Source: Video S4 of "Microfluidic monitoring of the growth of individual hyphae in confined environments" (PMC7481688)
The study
The authors culture two filamentous fungi, the soil isolate Talaromyces helicus and the model Neurospora crassa, in a PDMS-on-glass chip where two chambers are joined by 50 parallel straight microchannels (10 µm wide, 5.8 µm deep, 0.5 or 1 mm long). They film hyphae in the channels, with or without perfusion of glucose mineral medium through the far chamber, and compare this with growth on agar plates.

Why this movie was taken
It belongs to the time-lapse series of hyphae in the microchannels. The caption gives only "Video S4", so strain and perfusion state are not stated; hyphal width relative to the channels suggests N. crassa, but this is unsure. Single field, transmitted light, inverted microscope, no fluorescent marker. Several channels run horizontally. Images were taken every 5 min for N. crassa or every 10 min for T. helicus; no clock is printed. 75 frames. Scale bar 50 µm.

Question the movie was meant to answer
How do individual hyphae behave over time in narrow straight channels, and does this differ between neighbouring channels?

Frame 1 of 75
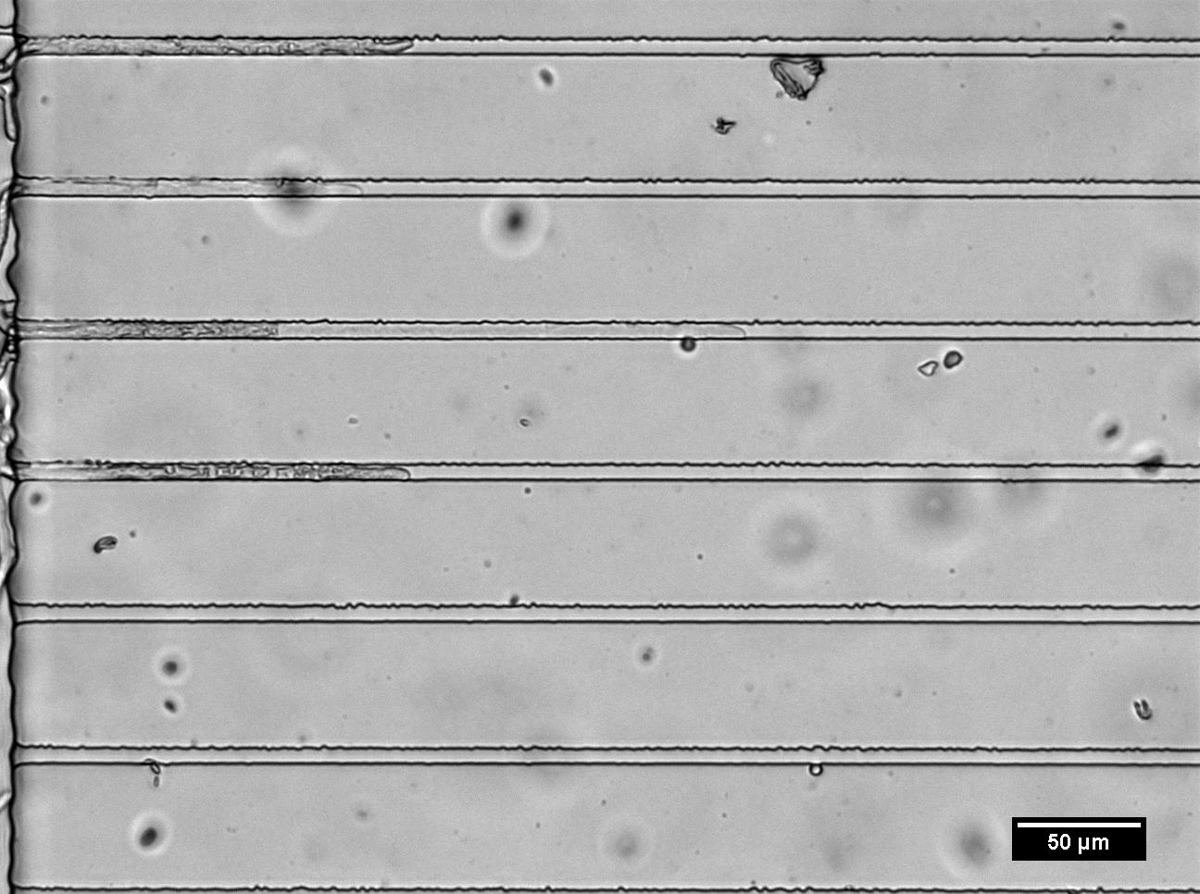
Filamentous fungi explore space as hyphae, which are walled tubes that extend only at the tip. Turgor pushes the apex forward, while vesicles delivered along the cytoskeleton supply new membrane and wall. Cross-walls (septa) divide the tube, but in ascomycetes such as *Neurospora* and *Talaromyces* a central pore usually lets cytoplasm, organelles and nutrients flow between compartments. After damage, Woronin bodies can plug that pore. Straight channels barely wider than a hypha remove most choice of direction, so the experiment asks whether each tip advances, stalls, branches or dies, and whether neighbours behave alike.

Four hyphae have already entered from the chamber, while the lower channels are empty. They differ even now. The first and fourth reach about 160 µm in, with granular, vacuole-like contents running almost to their rounded tips. The second, slightly shorter, is pale and low in contrast. The third reaches farthest, about 290 µm, but its granular cytoplasm stops at a straight transverse edge about 105 µm in, with a clear tube beyond. That edge is probably a septum, perhaps plugged, with an apical compartment that has lost its contents. Optically smooth living cytoplasm is the alternative. A single frame cannot show which tips are growing.

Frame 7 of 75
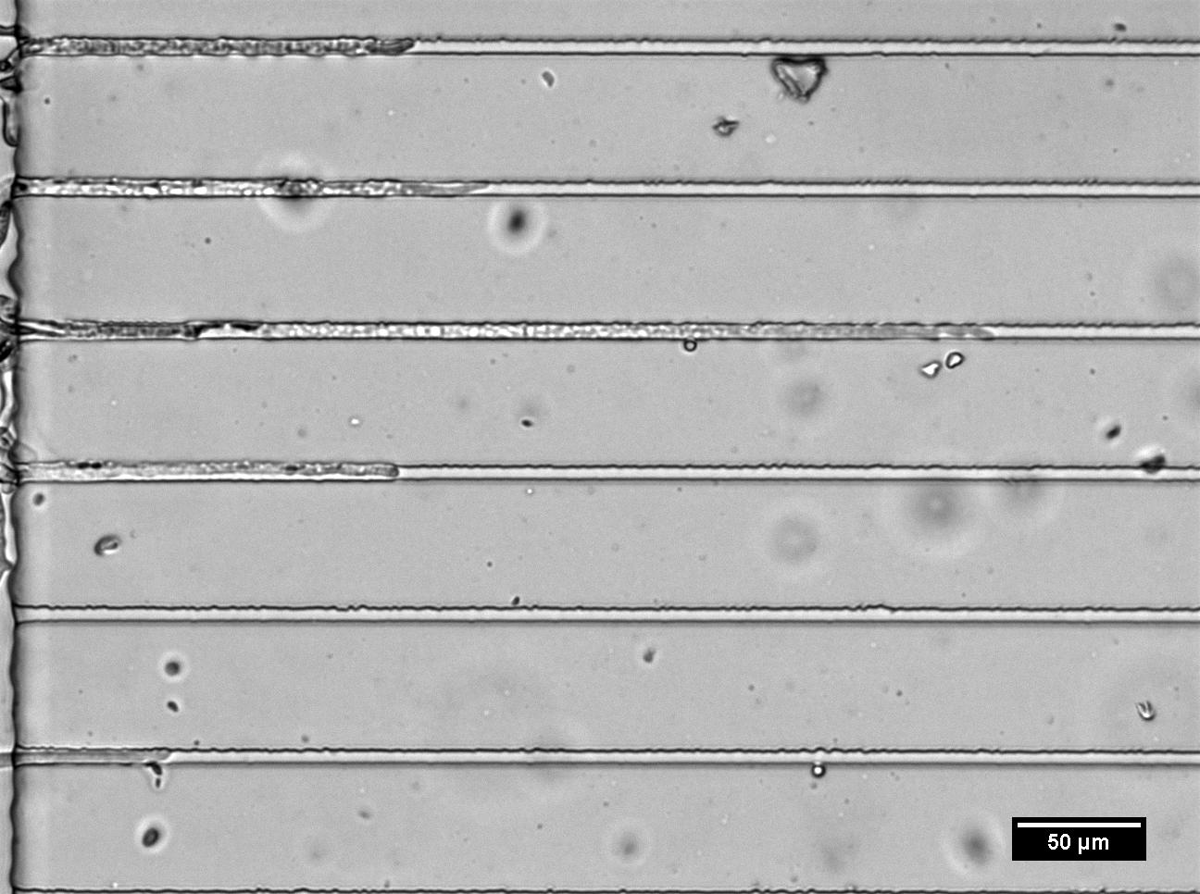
Neighbouring hyphae now follow separate fates. The third still extends, so I was wrong to suspect that its clear apical compartment was empty: it was living, turgid cytoplasm. Its tip stands still at first, speeds up to about 25 µm per frame, then eases to 19, gaining roughly 100 µm overall. Granules fill the tube behind it, probably vacuoles whose swelling helps keep cytoplasm at the apex, though a focus shift exaggerates their contrast. Meanwhile its dark basal segment shrinks back from the cross-wall, leaving a gap. A plugged septum probably spared the apical side, which may be growing on its own reserves; in Aspergillus niger, 58% of apical compartments kept growing, at unchanged speed, after the compartment behind was cut [PMC5519613].

The second hypha gains about 50 µm, briefly reaching 12 µm per frame before falling to about 6, and a new one enters the sixth channel at frame 3, reaching about 65 µm. The first tip stays put. The fourth draws back by about 5 µm, as a hypha losing turgor would, while a paler front sweeps through its dark contents to the tip at about 20 µm per frame. That speed matches tip growth, so a new hypha may be growing inside or alongside a dead one; refilling by cytoplasm is the alternative.

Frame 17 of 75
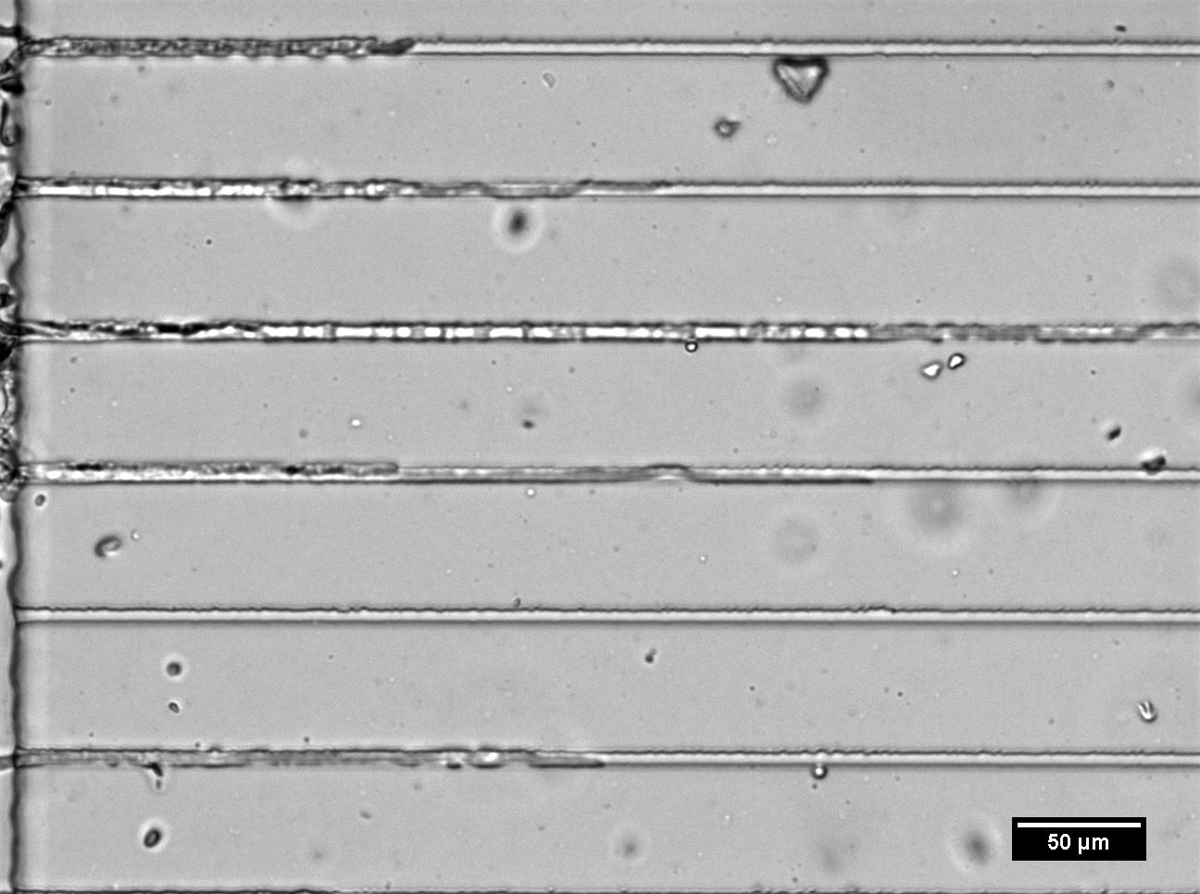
The fourth channel's new tip is a separate hypha. It slips past the old one, whose rounded end stays put, and advances about 190 µm at a steady 19 µm per frame. This rules out my refilling alternative and makes the old hypha look dead; the newcomer most likely squeezed alongside it. Being thinner than the channel, it follows one wall, crosses to the other and returns, so the walls redirect the tip without visibly slowing it.

The third and sixth tips keep a similar pace of roughly 15–18 µm per frame, and the third leaves the field at about frame 13. The second, also narrow and weaving, makes only 6–9. Because the channels match, its slowness probably reflects weaker supply or turgor from behind.

Behind the third tip, small granules give way to long, bright, tube-filling segments. These are probably vacuoles merging, which would let the hypha fill volume cheaply while cytoplasm concentrates forward, but the image is steadily losing focus, which also blurs small bodies together. The first hypha remains arrested and the fifth channel empty.

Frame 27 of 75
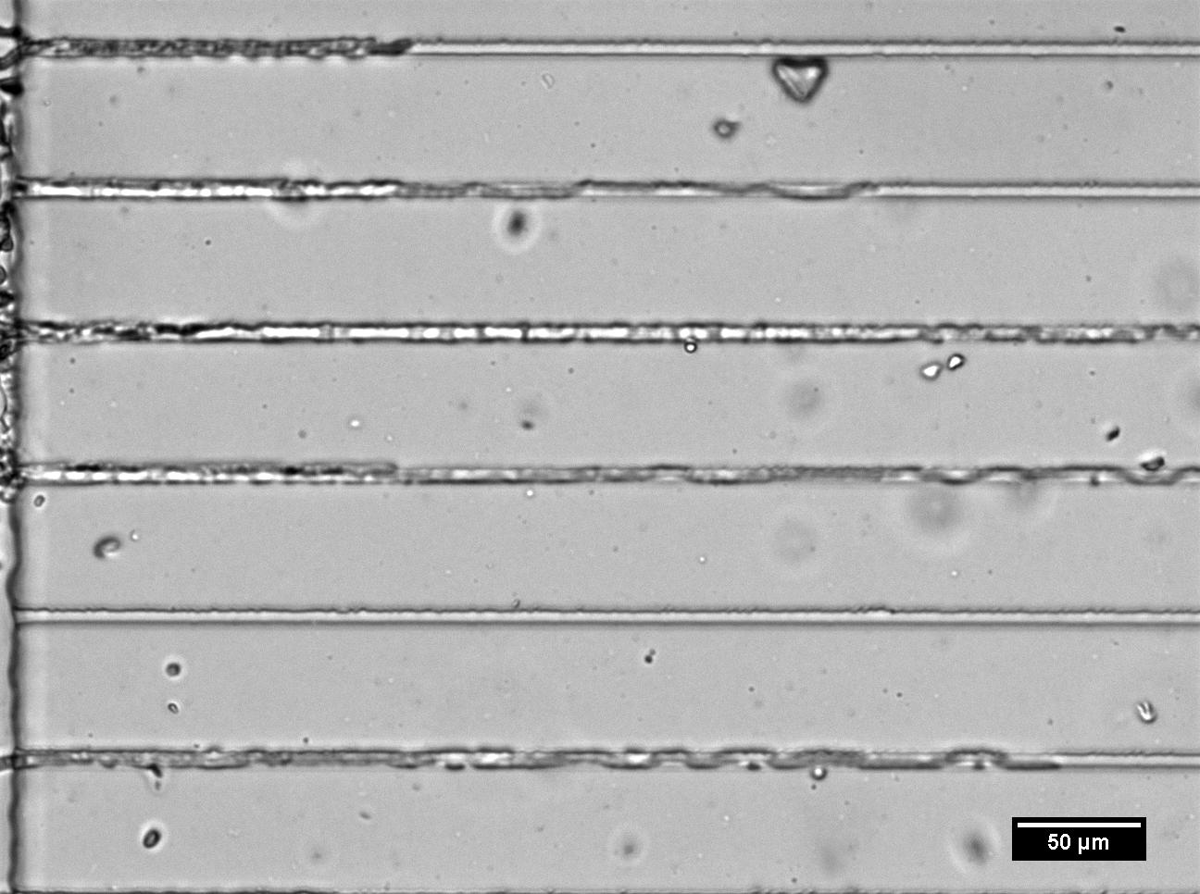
The second hypha is gaining speed, so its earlier slowness was not fixed. After another slow spell of about 6 µm per frame, its tip reaches 12, while the bright contents in its older part, probably vacuoles, shift and form longer segments. Perhaps vesicle supply and turgor build up as more cytoplasm feeds the apex, and expanding vacuoles may help push it forward; poor focus makes their true size uncertain.

The fourth and sixth tips hold about 18–19 µm per frame, and the fourth leaves the field. Both bend from wall to wall every few tens of µm without slowing, which suggests the apex keeps its direction until contact turns it. The bends then remain as a record of the tip's path. Behind the fourth tip the once-thin tube now fills more of its channel; it probably widened or filled with granular cytoplasm, though a second hypha alongside is possible.

Even at 5 min per frame, 19 µm is only about 0.2 mm per hour, slow for leading *N. crassa* hyphae on agar. Channels of hyphal width are reported to slow *N. crassa* about tenfold [PMC6613077], so speed does not settle the strain. The first hypha remains arrested and the fifth channel empty.

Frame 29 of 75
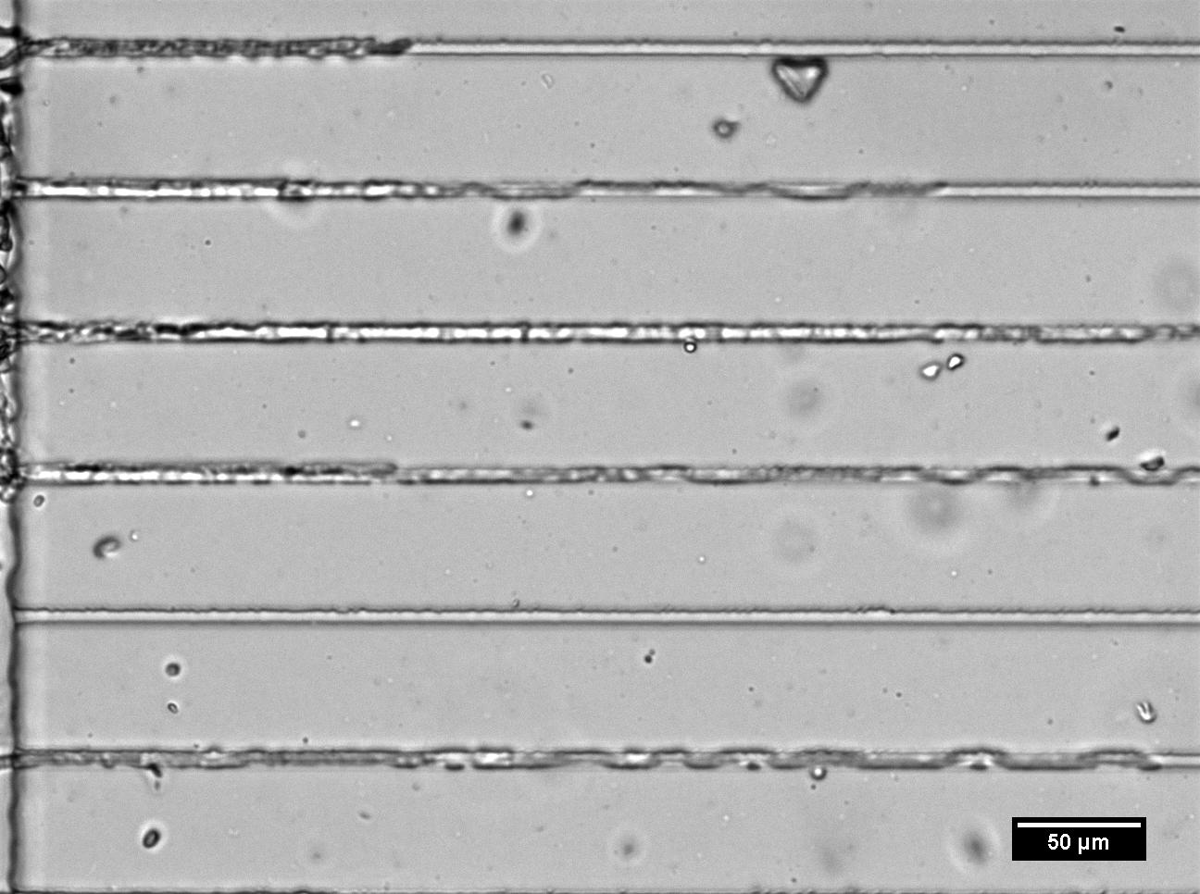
The second hypha keeps accelerating, which strengthens the idea that its early slowness was temporary. Its tip now gains about 13–15 µm per frame, up from 12, and is approaching the pace of its neighbours. Vesicle delivery or turgor is probably still building, though the movie measures neither.

The sixth tip holds roughly 18–21 µm per frame while, between the last two frames, it leaves one wall, runs briefly along the other and turns back. Changing direction therefore costs it little speed. The walls probably turn the apex on contact, but an intrinsic wavering of the growth axis could also contribute.

In the older part of the third hypha, bright contents shift and change length between frames, while two fine transverse lines about 80 µm apart hold still. They are probably septa. Vacuoles would then be rearranging within each compartment, while open septal pores could still carry cytoplasm forward.

The first hypha remains arrested and the fifth channel empty.

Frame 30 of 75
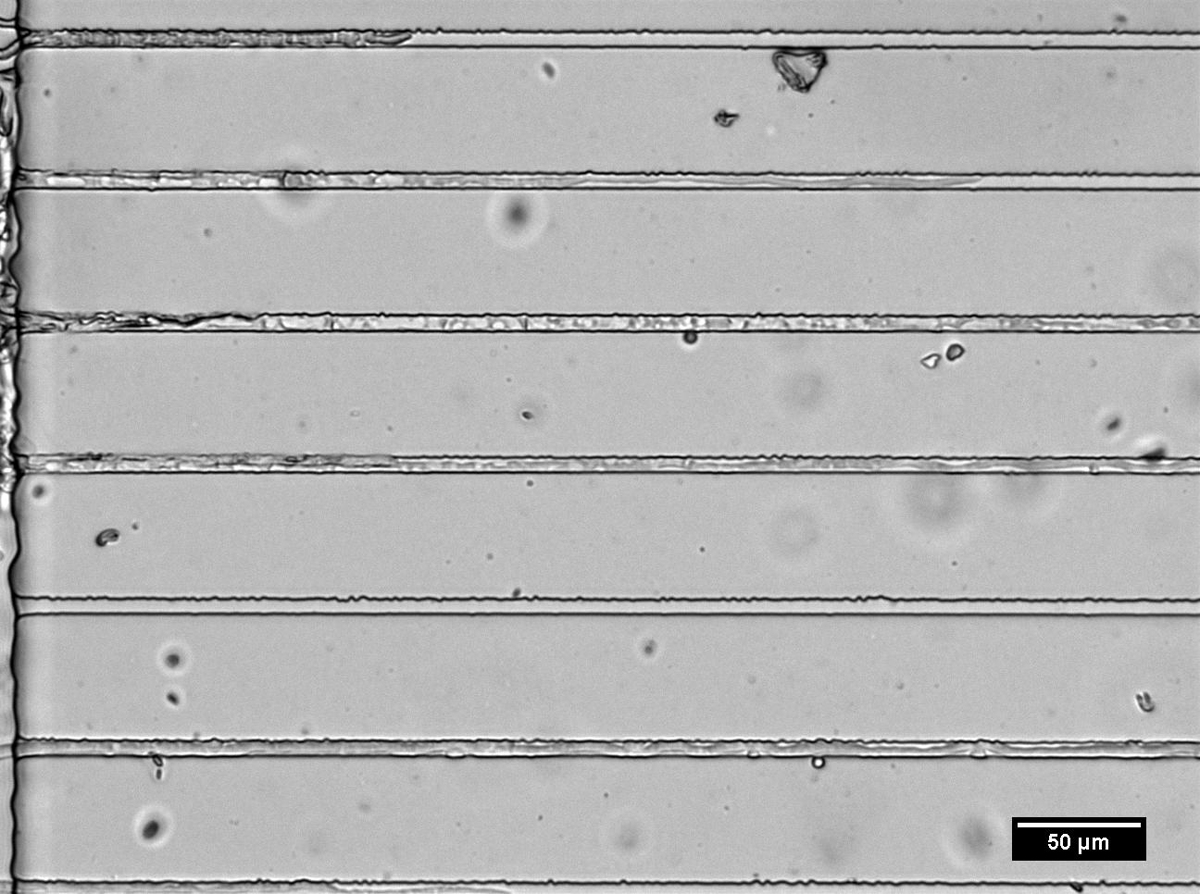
The second hypha continues to extend, its tip gaining about 15 µm and nearly matching the pace its neighbours have kept. The sixth tip has reached or passed the field edge, so it advanced about 15 µm or more too.

Refocusing, not physiology, accounts for the sudden loss of bright contents, but it clarifies the older tubes. The third hypha's basal portion is a crumpled, apparently collapsed wall ending about 100 µm in, near the original cross-wall, while full-width tube continues beyond. This supports a plugged septum protecting the living side. Both suspected septa remain in place, strengthening that identification. I overread its long, smooth vacuoles: in sharper focus the contents look more finely divided, although elongated, round-ended compartments, probably vacuoles, persist in the second hypha.

In the fourth channel, the dead hypha and its replacement now lie visibly side by side. A seventh channel comes into view already occupied to roughly 200 µm; the stage shift exposed it, so its entry time is unknown. The first hypha stays arrested and the fifth channel empty.

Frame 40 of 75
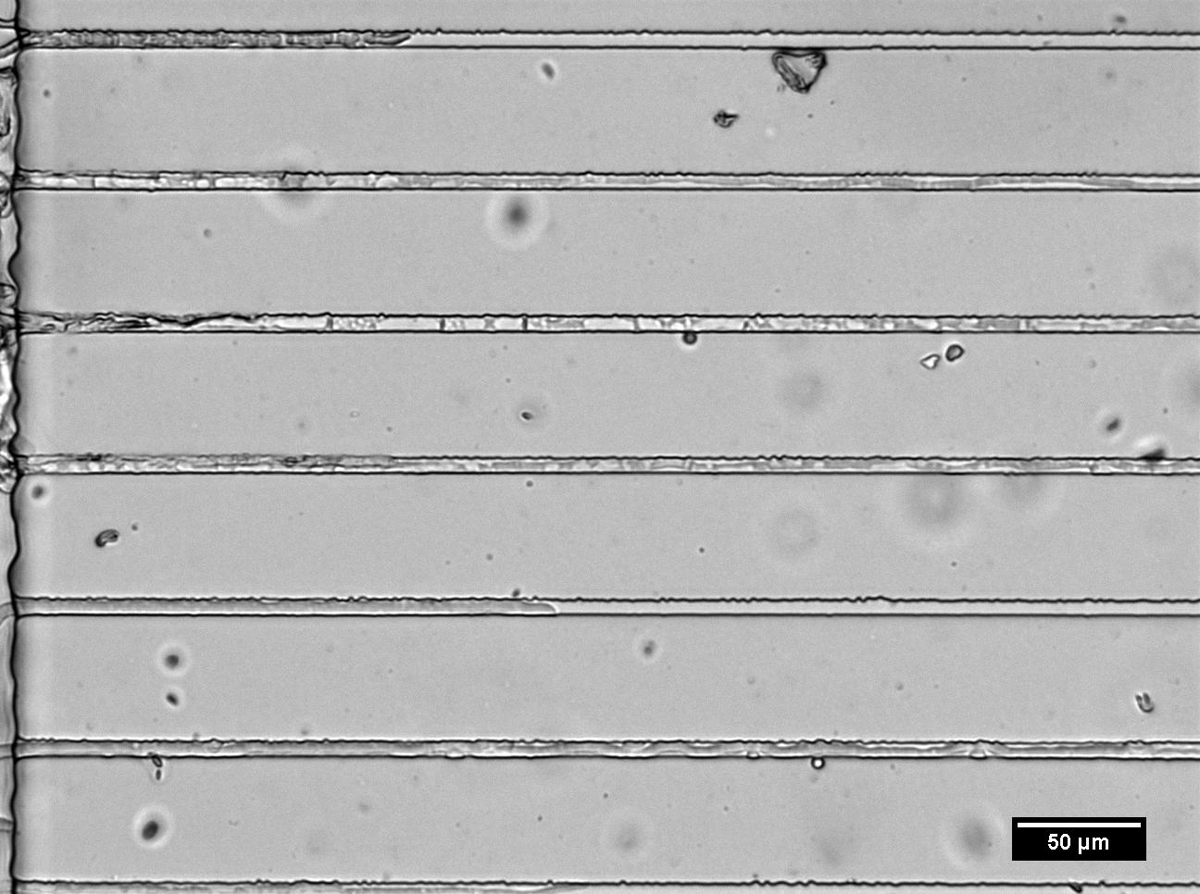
The fifth channel has gained its first hypha, and it is the fastest so far. The tip appears about 10–15 µm inside at frame 33 and then extends at a near-constant 28–32 µm per frame to about 220 µm, against 15–21 for most neighbours. Unlike the second hypha, it shows no slow build-up, so it was probably already well supplied with vesicles and turgor by the mycelium in the chamber; fresh medium in the unused channel may also help. The second tip, once the laggard, leaves the field by frame 36. The seventh hypha is the slow one now: it lives and extends, but gains only about 30 µm, or 3 µm per frame.

Beyond the collapsed base of the third hypha, more transverse lines now divide the tube, three of them 35–45 µm apart. They hold position over several frames, as septa would and drifting vacuole borders would not. The middle one sharpens at constant focus, as do two lines about 33 and 83 µm into the second hypha. They are probably being completed, or revealed as vacuoles clear them. Older hypha is thus probably becoming vacuolated and compartmentalised.

The first hypha remains arrested, its contents motionless.

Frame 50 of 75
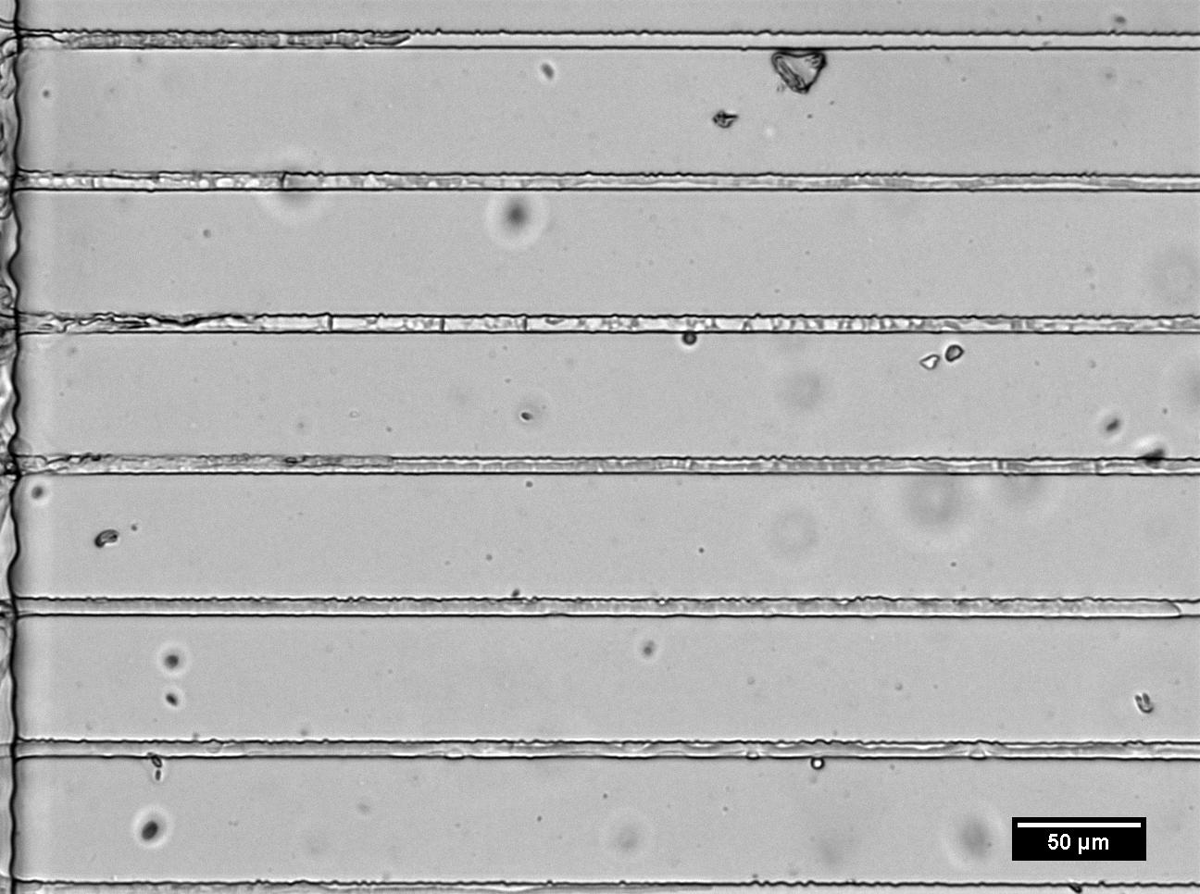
The first channel, still until now, is being disturbed from its mouth. From about frame 48 a smooth, clear body occupies the mouth, and the old hypha's dark contents are pushed aside over the first 20 µm or so, though its tip stays put. A second hypha is probably forcing its way in, as in the fourth channel; shrinkage of the dead hypha is the alternative.

The fifth hypha has nearly crossed the field. Its tip advances about 26–29 µm per frame until frame 47, then about 20 µm per frame, in the range of its neighbours. Its speed was therefore not fixed either. Supply to the apex may lag as the tube lengthens, though a brief pulse in growth is also possible. The older tube keeps finely granular, almost uniform contents, and no branch appears to slow the tip. The slow seventh hypha meanwhile quickens to about 5–6 µm per frame, gaining roughly 50 µm.

In the third hypha, three cross-lines persist, about 45 and 33 µm apart, with a fourth some 90 µm beyond, while others fade. I therefore counted too many septa: the fading lines were probably cytoplasm between vacuoles. Small rounded compartments now crowd the tube farther on, suggesting that vacuoles are still rearranging.

